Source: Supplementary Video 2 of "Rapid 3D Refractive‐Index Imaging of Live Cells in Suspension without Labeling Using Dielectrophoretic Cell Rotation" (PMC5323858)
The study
The authors combine interferometric microscopy with a microfluidic channel in which electric (dielectrophoretic, DEP) forces trap single suspended cells and are used to turn them, so that each cell can be viewed from many angles for label-free 3D refractive-index mapping.

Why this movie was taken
It shows the raw data. One live, unlabelled cell, an MCF-7 human breast cancer cell according to the matching figure, is held in PBS in a field cage of eight electrodes (four below, four above) in a 35 µm high channel. Radio-frequency signals are applied to turn it. The single grey panel is a transmitted helium-neon laser image (632.8 nm, 60x objective). The fine stripes are off-axis interference fringes, which encode the phase delay of the light; there is no fluorescence. The paper sets a full turn to 10-14 s in its experiments, but frame interval, playback speed, rotation axis and scale are not given for this movie.

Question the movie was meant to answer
How do the cell's interferogram, position and orientation behave over time while the rotating field is applied?

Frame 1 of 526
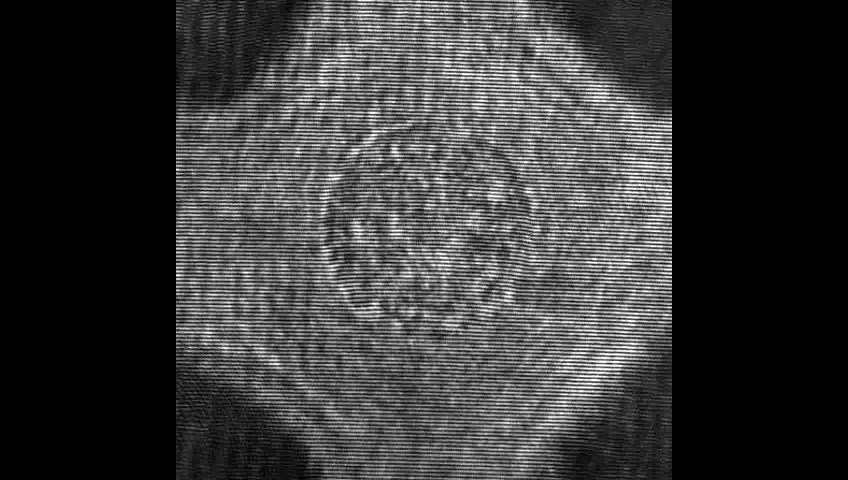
The cell, an MCF-7 breast cancer cell, is held in suspension near the centre of the cage, between four opaque electrode tips. MCF-7 cells are epithelial and normally spread on a substrate; once detached, such cells round up as the contractile actomyosin cortex pulls against internal pressure, which fits the nearly circular outline here.

The trap acts on the cell's electrical properties. In conductive PBS, the thin insulating membrane usually makes a cell less polarizable than the medium over much of the radio-frequency range, so negative DEP probably pushes it to the field minimum at the centre. A rotating field also induces a dipole that lags behind it, and this lag produces a torque that viscous drag balances, giving steady rotation.

The contrast comes from the cell's own dry mass: proteins, nucleic acids and lipids slow light more than PBS does. The fringes shift and bend at the cell's margin, and the interior is coarsely mottled, consistent with uneven contents, although laser speckle adds to the texture and no nucleus or other organelle can be identified.

The cell looks intact, with no obvious blebs. A single frame cannot show whether it is already turning; the test is whether its internal pattern moves while its outline stays centred.

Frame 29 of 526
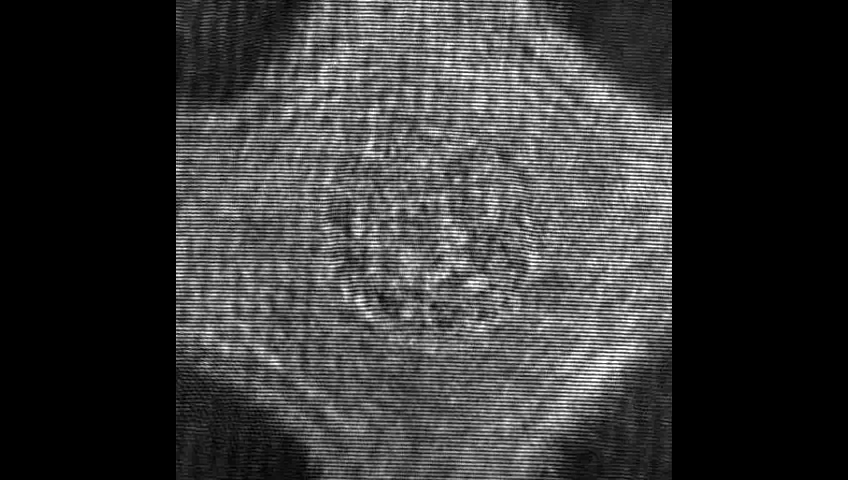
The cell is very probably turning now, and the trap holds it in place as it does. Its mottled interior has been replaced almost everywhere while its side margins stay nearly fixed and the fringes in the surrounding PBS barely change, so the change belongs to the cell rather than to the laser or the chamber.

The pattern does not swing round as a rigid disc, as it would if the cell spun about the viewing direction. Light is instead crossing its unevenly distributed dry mass along new paths, which fits rotation about an axis lying across the view. Organelle transport would be unlikely to remake the whole texture within so few frames, although some internal motion or a change in focus could contribute.

The upper margin has become less distinct and the lower one reaches slightly further out. The cell is therefore probably not a perfect sphere and is presenting a different profile, although a small drift or cortical deformation could look similar. No bleb is evident.

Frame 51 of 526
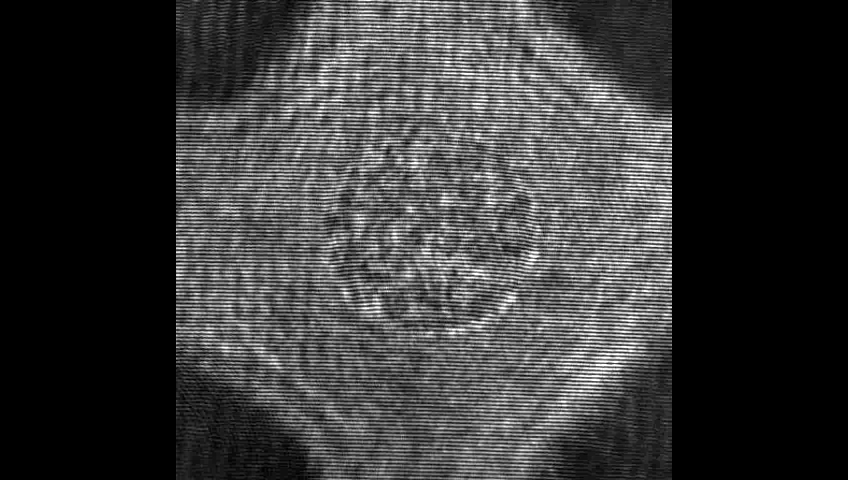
The cell is still turning in the trap, apparently smoothly rather than in jumps. Its internal texture keeps some recognisable patches over a few frames, then loses most of them by the end of the interval.

The cell's lower edge draws back and becomes a cleaner, rounder arc, and the upper edge draws in too, so its height falls by about 6-7% while the distance between its side margins hardly changes. A slightly elongated body rolling about an axis that lies across the view, roughly from side to side, would do this: its long dimension tips toward the viewing direction while its extent along the axis stays the same. A bright patch just inside one side margin persists while the centre is remade, but edge diffraction or stationary laser speckle could hold it there, so it says little about the axis.

Slight axial drift changing the focus could add to the sharper rim. A cortex under tension probably keeps the cell compact as it rotates, with no evident bleb or swelling.

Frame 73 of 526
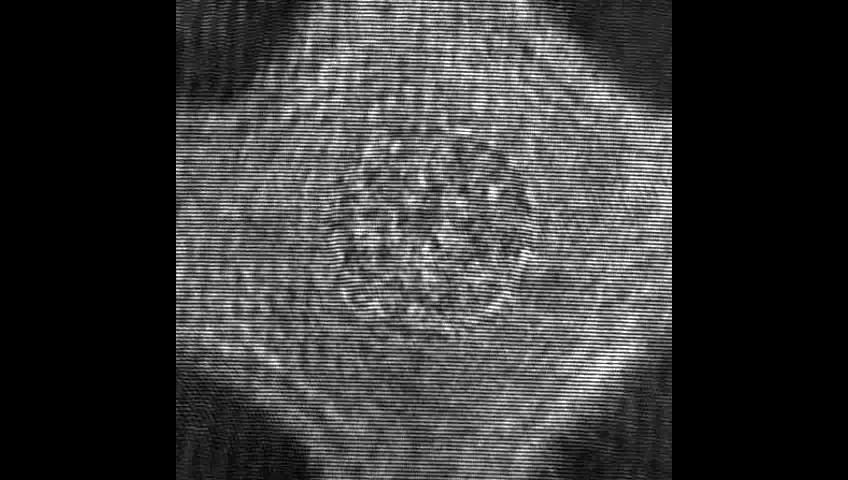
The cell keeps turning in place, and the trap still balances it near the cage centre. Over these frames, patches of its interior persist briefly and are then replaced, while the fringes in the surrounding PBS stay almost unchanged, so new parts of its dry mass are still entering the light path.

The smooth lower arc breaks up early in the interval into a fainter, more irregular edge, and part of the upper edge is sharper by the end. The cell stays in its compact aspect, with height and width nearly equal. Its surface therefore probably has uneven relief or nearby contents that rotate through the profile, though slight tilt or axial drift could also redistribute edge contrast. The changes are too small to show cortical contraction or volume loss, and no bleb is evident.

One bright patch inside the cell stays nearly fixed while its neighbours change. Stationary laser speckle seen through the cell is the likeliest cause, so such patches cannot locate the rotation axis.

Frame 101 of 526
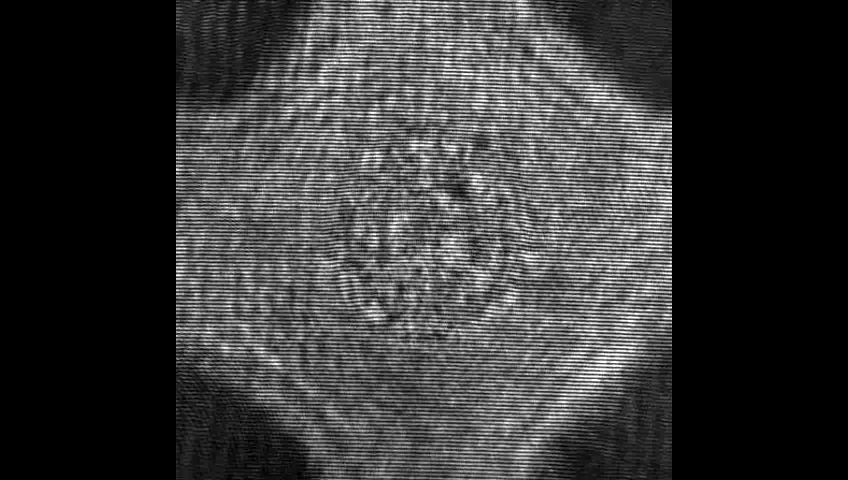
The cell keeps rolling and brings its longer profile into view: its height grows by about 6-7% while its width hardly changes. A slightly elongated, fairly rigid body turning about a side-to-side axis would do this, whereas swelling would widen it as well.

This interval also gives the first clearly trackable piece of the cell's contents. A dark patch, off-centre toward one side, climbs steadily toward the upper edge, most clearly over the last ten to fifteen frames, with almost no sideways movement, by about a third of the cell's diameter over the interval. Off-axis material does this when the cell rolls about a side-to-side axis, and organelle transport would rarely be so straight or keep pace with the whole texture. It does not show which way the cell rolls: transmitted light superimposes the near and far halves of the cell, and other, fainter marks move the opposite way, as expected from the other half.

The cell's side margin nearest this patch, sharp earlier, becomes diffuse, perhaps through slight tilt or axial drift changing the focus. The cell stays centred, so the trap still holds, and no bleb is evident.

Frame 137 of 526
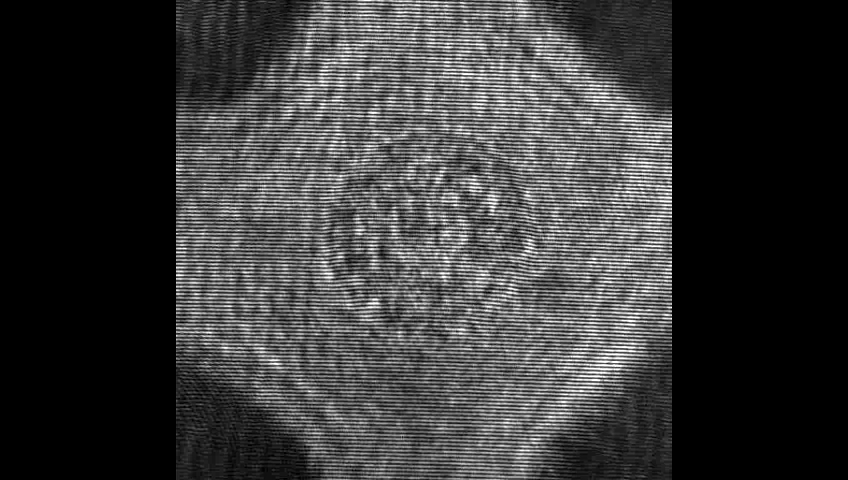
The cell rolls out of its longer profile into a compact, rounder one. Its height falls by about 7%, while its width grows by only 2-3% and a clearer, rounder upper arc appears. An elongated body tipping its long dimension toward the viewing direction explains most of this. Swelling does not fit, because one dimension shrinks as the other grows. Exact rotation about a side-to-side axis would leave the width unchanged, so the axis is probably slightly tilted, or a small axial shift has changed the edge focus.

The dark patch followed earlier moves nearer the upper edge over roughly the first twelve frames, slows, and can no longer be traced once it lies about two-thirds of the way from the cell's centre to the rim. Material on a circular path would slow in this way where that path turns along the viewing direction, so the patch is probably dense or scattering contents about two-thirds of a radius off the axis. This strengthens the side-to-side axis but not the sense of rotation, because the patch could lie in either the near or the far half of the cell.

New texture replaces the interior behind it, and the smoother, paler region low in the cell cannot be identified as the nucleus. The trap still keeps the cell near centre, with no evident bleb.

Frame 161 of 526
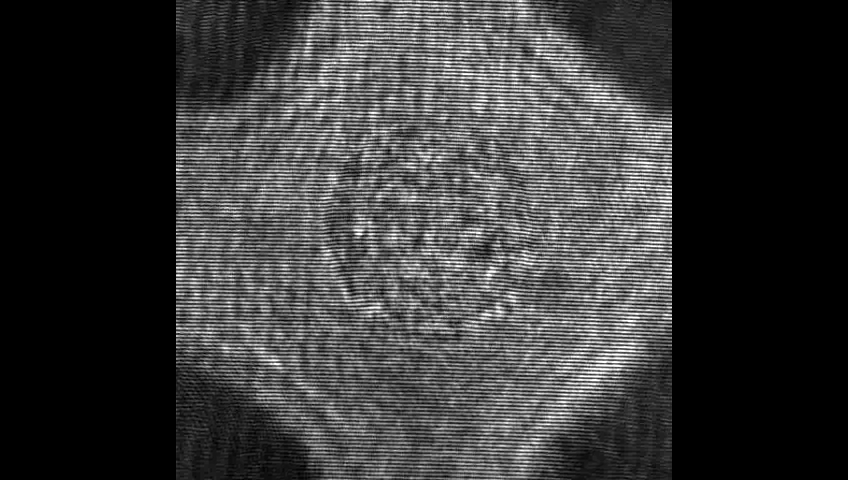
The trapped cell completes its first full turn. From about frame 150 its internal pattern of phase delay begins to resemble that at the start of the movie, and at frame 161 it matches the pattern about 149 frames earlier. A repeat of the interior, and not just of the outline, is hard to explain except by the same cell returning to the same orientation, so one turn takes roughly 150 frames. Organelles have therefore kept much the same arrangement for a whole turn, as expected when the cytoplasm is carried round as one body.

The clear upper arc fades while the lower flanks stay better defined, and the cell's height grows again by about 4-5% at nearly constant width. Its longer aspect is returning, for the second time since the start; swelling would not be so one-sided.

A dark patch at about mid-height, off to one side, recurs in nearly the same place while the texture round it is replaced. Stationary laser speckle seen through the cell is its likeliest cause, so it marks neither the axis nor the direction of roll. The cell hardly moves between the electrodes, and no bleb is evident.

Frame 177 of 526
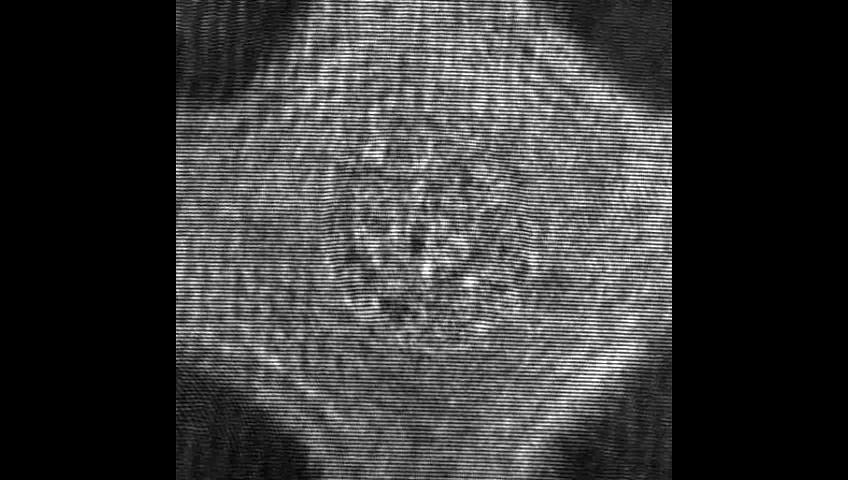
The cell keeps rolling in the trap and comes close to its longest profile again. Its lower edge now reaches further from the cage centre as a faint, thin arc, and the lower flank that looked straight earlier is rounder, while both side margins stay almost where they were. The profile and the interior resemble those near frames 12-28, one turn of about 149 frames earlier. The extension therefore belongs to the cell's fixed shape rather than to swelling or a change in focus.

The dark patch at mid-height stays near its place for most of the interval but is gone by the end, when another dark spot lies near the cell's centre. A feature that holds still while the cell turns is probably stationary speckle, strengthened or weakened by whatever passes over it.

A further dark area appears near the lower edge late on. Rolling about a side-to-side axis would bring new contents into view there, from either the near or the far side, so it does not reveal the sense of rotation. No bleb is evident.

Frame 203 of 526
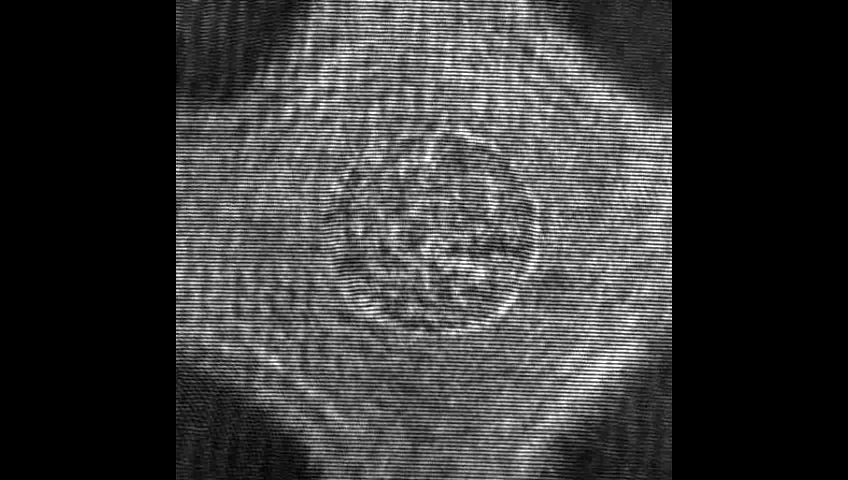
The cell turns a more compact, almost circular profile into view. Its faint lower protrusion disappears within about ten to fifteen frames and a smooth, crisp arc takes its place. By the end the arc continues up one flank to the upper edge. The cell's height falls by about 6% while its width barely changes. The same shortening occurred near frames 29-54, one turn earlier, and the interior matches as well, so an elongated, fairly rigid body rolling about a side-to-side axis explains this better than shrinkage or active cortical rounding. A small axial shift may sharpen the edge too.

The dark area that appeared near the lower edge continues upward along a faint, straight path, climbing by roughly half the cell's diameter with little sideways motion. Its pace is close to that of the cell's own surface at one turn per 149 frames, so it is probably carried by peripheral material and not by transport inside the cell. Whether that material lies on the near or the far side cannot be told, so the sense of rotation stays open. The dark spot at the centre lasts only a few frames and is no marker. The trap still holds the cell centred, and no bleb is evident.

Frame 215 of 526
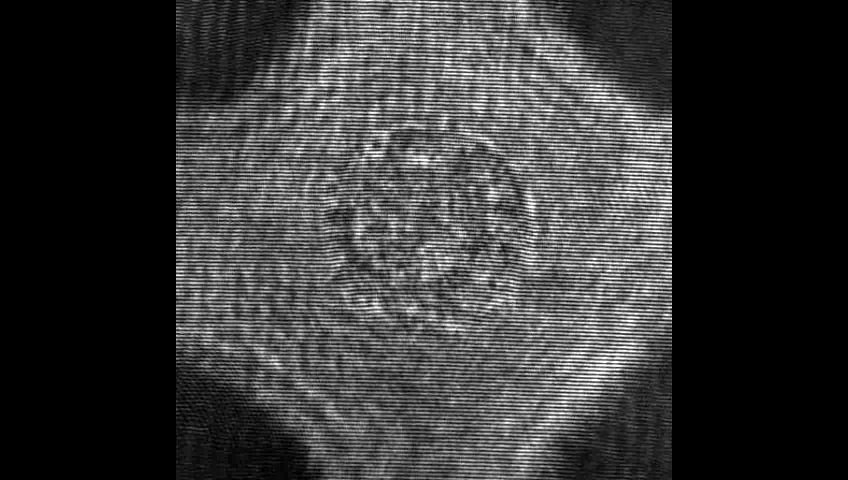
The cell rolls out of its compact, clean-edged profile. Its crisp lower arc fades within the first six frames or so and then breaks into short segments, while the opposite upper shoulder becomes clearer and is lined by bright patches at the end. Its width and height barely change, so an uneven surface turning through the profile explains this better than a change in volume, although a small axial shift could move the sharp edge too.

As the arc fades, the cell's lower flank on one side shows a band of fairly smooth, evenly tilted fringes outside the coarse central texture. There the phase delay changes gradually, as it would through thinning cytoplasm with few strong scatterers; whether the inner boundary is nuclear cannot be told.

The roll direction gains no support: the dark patch near one side fades almost in place, and a bright patch above it stays fixed, which could be speckle. The cell remains centred, with no evident bleb.

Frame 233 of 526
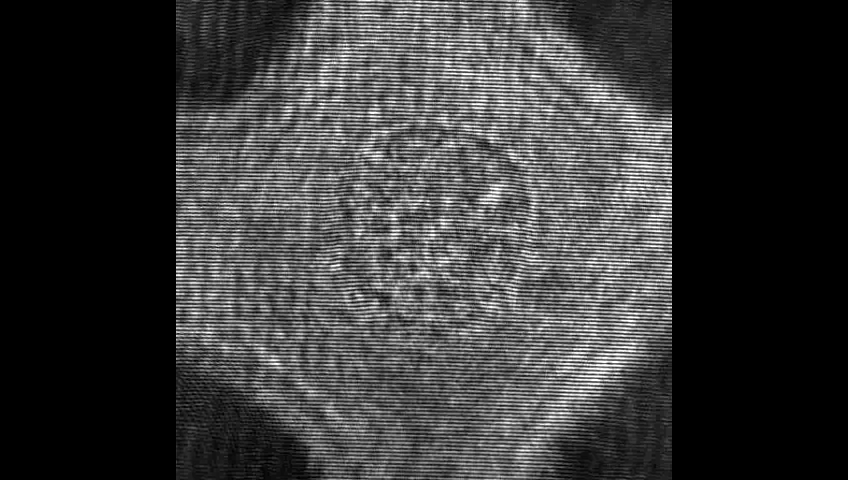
The trapped cell keeps turning, and fresh contents replace most of its central texture within about six frames while it stays between the electrodes. Its height begins to grow again, by about 4%, while its width narrows by only 1-2%: the longer aspect is rolling back into view, as it did near frames 66-84, one turn of about 149 frames earlier. The interior matches that earlier turn too, which makes a fixed, slightly elongated shape much likelier than a volume change.

A bright patch near the lower edge seems to give way to one higher up midway through, but this could be two different scatterers or speckle, and movement in the projection cannot say which side of the cell is rolling upward. A bright patch in the upper flank holds its place throughout and sharpens into a streak at the end. Focusing of light through the cell or stationary speckle could do this, so it does not settle the axis.

The upper shoulder's bright rim gives way to a thin dark arc, and the lower flank opposite the previously noted smooth band loses its clear edge. Uneven surface relief turning through the profile, perhaps with a slight axial shift changing the focus, would explain this. No bleb is evident.

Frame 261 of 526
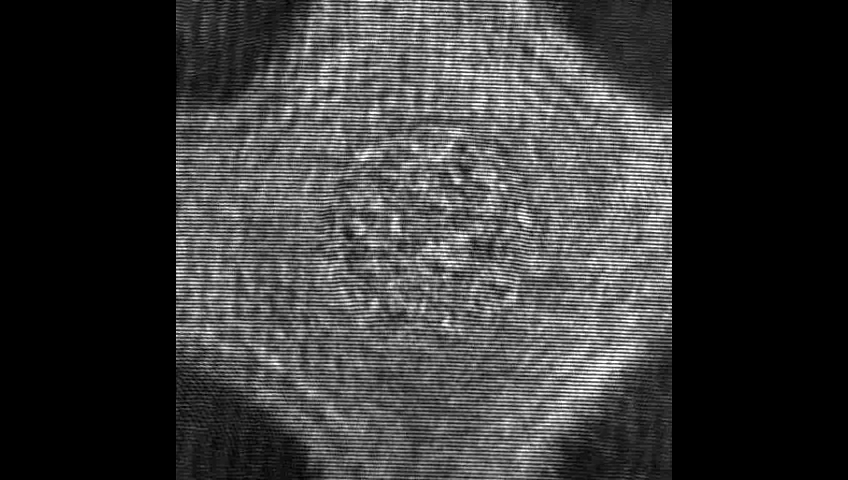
The cell keeps rolling and shows the same contents again. A dark patch in the upper half, off-centre toward one side, becomes distinct midway through and climbs toward the upper edge by at least a sixth of the cell's diameter, with little sideways motion. It repeats the path of the patch seen around frames 85-113: at frame 250 it has the same height and sideways position as at frame 101, and the rest of the interior matches as well. This is almost certainly one piece of dense or scattering material coming round again after about 149 frames, so it marks rigid rotation about a side-to-side axis and excludes organelle transport as the main cause. It still does not give the sense of rotation, because the near and far halves of the cell are superimposed.

The cell's height peaks near frame 250, about 8% above its most compact value, and falls slightly by frame 261, while its width changes little. This is the elongated aspect passing through the view, not swelling.

A small bright streak near mid-height, on the opposite side, stays in place throughout and is probably speckle. The brighter streak in the upper flank vanishes within about five frames. As the thin dark upper arc fades, the lower flanks become clearer midway and then lose definition. The cell remains centred, with no evident bleb.

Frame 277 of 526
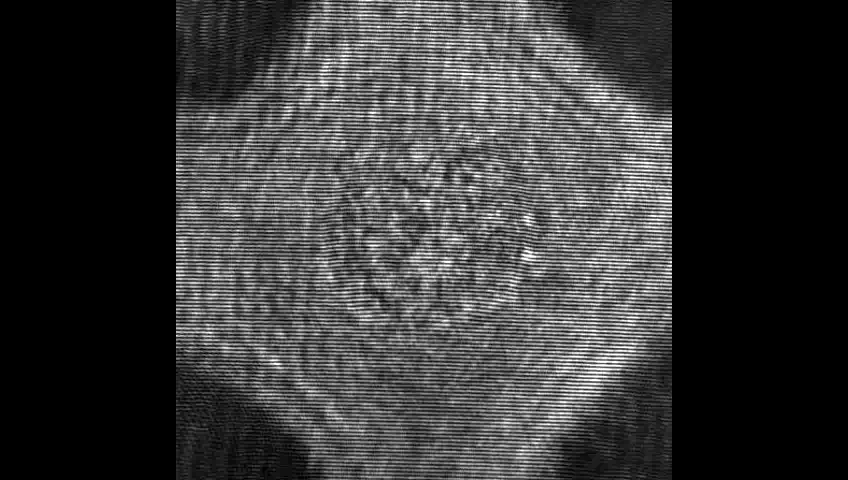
The cell keeps rolling in the trap and turns from its longer aspect into a compact one with a better-defined lower side. Its height falls by about 5% while its width grows by 1-2%, as it did one turn earlier around frames 112-128, and its interior again matches those frames. A fixed, slightly elongated shape rolling about a side-to-side axis therefore explains the change, and contraction or loss of volume need not be invoked.

The bright-rimmed cap along its upper edge persists for roughly eight frames, then fades into diffuse texture. Meanwhile, gently curved fringes line its lower flanks more continuously, and bright spots sharpen at one side margin. Surface relief or peripheral contents turning through the profile would do this, although slight tilt or axial shift could also exchange a sharp upper edge for a sharp lower one.

The mid-height streak lasts about ten frames and is gone by the end, probably speckle altered by the contents passing over it. The dark patch that climbed earlier is lost early on, as it was on the previous turn when it came near the top of its path. Another dark patch appears near the same upper site late in the interval; it is not followed long enough to say what it is. The cell stays centred, with no evident bleb.

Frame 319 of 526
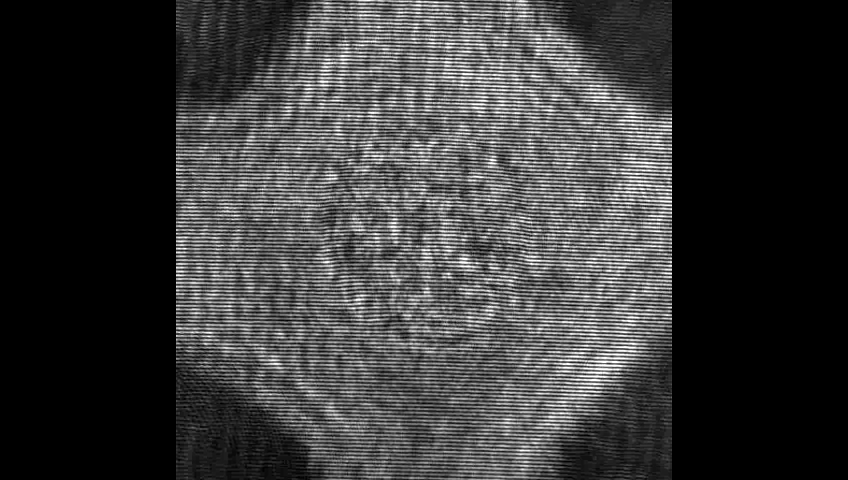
The cell keeps rolling in the trap and again brings its longer profile into view, its height growing by about 6-7% while its width narrows slightly. Early on its upper shoulder on one side sharpens into a clean arc, which then fades. By the end its lower edge reaches slightly further out as a faint, thin arc. Similar lower extensions appeared near frames 29 and 177, and now the interior matches one turn earlier as well: frame 319 closely repeats frame 170. The cell is thus past two full turns of about 149 frames each, at a steady rate. The longer profile also appears midway, near frames 103 and 250, because an elongated body shows it twice per turn.

So close a repeat of both outline and contents means that the cell turns as a nearly rigid body and keeps its internal arrangement from turn to turn, which argues against swelling or large cytoplasmic flow.

A dark patch at mid-height, off to one side, stays almost in place from about frame 291 onward while the texture around it is replaced. It sits where the patch near frame 161 sat and is probably stationary speckle. The sense of rotation remains open. The cell stays centred, with no evident bleb.

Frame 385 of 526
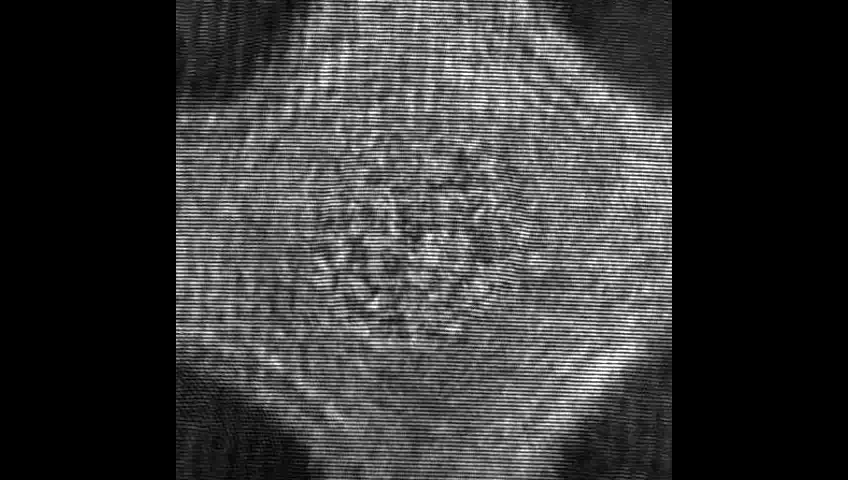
The cell changes its axis of rotation. Until about frame 325 it goes on rolling about the side-to-side axis, repeating the orientations of one turn before. Within a few frames of 326 this stops, and its contents begin to move sideways: it now turns about an axis running from its upper to its lower edge, at right angles to the first and still across the view. So quick a change, made while the cell shifts sideways by about 4% of its diameter and settles slightly lower, points to a new phase pattern on the electrodes and not to anything the cell does. The authors' companion movie of the device likewise shows rotation labelled ROTx followed by ROTy.

A dark patch somewhat below mid-height supports the new axis. From about frame 341 it crosses the cell toward one side by roughly two-fifths of its diameter while keeping nearly the same height. The cell's height, which used to rise and fall twice per turn, now drifts down only slightly, while its width grows by about 3% late in the interval.

The upper shoulder on that side sharpens into a bright-rimmed arc around frames 341-352, and the lower flank below it forms a crisp arc by frame 363. Fairly smooth, tilted fringes border the opposite lower flank, probably where cytoplasm thins toward the rim. No bleb is evident.

